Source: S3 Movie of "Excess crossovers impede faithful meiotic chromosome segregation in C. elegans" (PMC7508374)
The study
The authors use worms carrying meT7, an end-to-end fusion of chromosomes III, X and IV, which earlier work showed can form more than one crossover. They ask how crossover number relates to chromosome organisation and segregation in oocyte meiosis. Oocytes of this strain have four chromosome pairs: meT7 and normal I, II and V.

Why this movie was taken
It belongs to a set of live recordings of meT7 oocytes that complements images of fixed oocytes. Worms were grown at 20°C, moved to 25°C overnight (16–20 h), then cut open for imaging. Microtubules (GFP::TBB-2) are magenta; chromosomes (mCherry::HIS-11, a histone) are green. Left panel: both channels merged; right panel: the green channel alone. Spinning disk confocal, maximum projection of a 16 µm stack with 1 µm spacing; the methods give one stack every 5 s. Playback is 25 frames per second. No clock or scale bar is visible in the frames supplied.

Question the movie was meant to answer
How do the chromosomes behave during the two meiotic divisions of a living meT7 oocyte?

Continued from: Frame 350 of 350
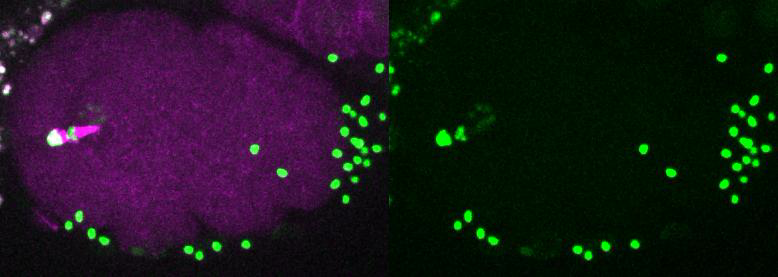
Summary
A worm oocyte divides its chromosomes twice with spindles lacking centrosomes, discarding one set at the cortex each time. At 5 s per frame, this oocyte held four bivalents in a cortical spindle that tightened into a ball by about 5 min; the broadest, nearly half the chromatin area, was probably meT7. Homologs began parting near 7 min (frame 89) and were clearly in anaphase I by 9 min (frame 107). Microtubules filled the space between the sets, probably pushing them apart, while a HIS-11 bridge stretched between them. The bridge dimmed to near the tubulin-only level by about 12.5 min (frame 150), leaving a rod on the outer set. Microtubules regathered around the retained chromosomes, passed through a many-cornered stage and formed a bipolar meiosis II spindle by 16.5 min (frame 200). It shortened, moved to the cortex and entered anaphase II near 21–22 min (frames 258–269), the sister sets parting before the spindle elongated. They separated with no distinct bridge. By 29 min the inner chromatin was dim and spread, probably decondensing.

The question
The movie answers partly. The chromosomes complete two ordered rounds of separation, but anaphase I is not clean: a chromatin bridge persists from about frame 107 to 149. It stays continuous as the spindle turns (frames 116–134), so lagging or linked chromatin is likelier than overlap. In wild-type oocytes only about 2% of anaphase I spindles had lagging chromosomes [PMC4412107]. When the bridge goes, the rod on the outer set and the block facing it each hold about half of their set's HIS-11 area, as expected of meT7, which joins three of six chromosomes. In the companion S1 movie of this strain, one large body stays tethered to the first polar body while three small ones lie free. Here the link resolves, and the large body aligns with three smaller ones (frames 182–200) and parts in anaphase II (frames 258–312). No marker proves the large body is meT7, areas in a projection are rough, crossovers are not marked, and this is one oocyte without a control. The movie therefore cannot show that extra crossovers cause the bridge, or that the final sets are equal.

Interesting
1. The first polar body lies outside the cytoplasm at frame 200 but appears surrounded by it, against the second outer set, at frame 350. Extrusion may have failed late, perhaps because bridging chromatin disturbed abscission. Low confidence: projection could mimic it, although the tethered polar body in S1 also ends up moving inward. Test: a plasma membrane marker with full z-stacks, in meT7 and control oocytes.

2. The stretched chromatin ends as a rod on the outer set, after the bridge thinned most beside the inner set. The link may resolve near one end, where the last cohesion or crossover sits. The rod is clear; its cause is a guess. Test: tag a meT7 locus, image the cohesins REC-8 and COH-3/4, and look for DNA breaks.

3. Fine cytoplasmic microtubules become denser as anaphase I begins (frames 91–107), are sparsest while the meiosis II spindle assembles (about 150–220), and partly return as it shortens (from about 221). Smaller changes before anaphase I are close to frame-to-frame variation. This could reflect cell-cycle control of microtubules across the whole oocyte. Moderate confidence in the pattern. Test: EB1 comets and γ-tubulin with APC/C depletion.

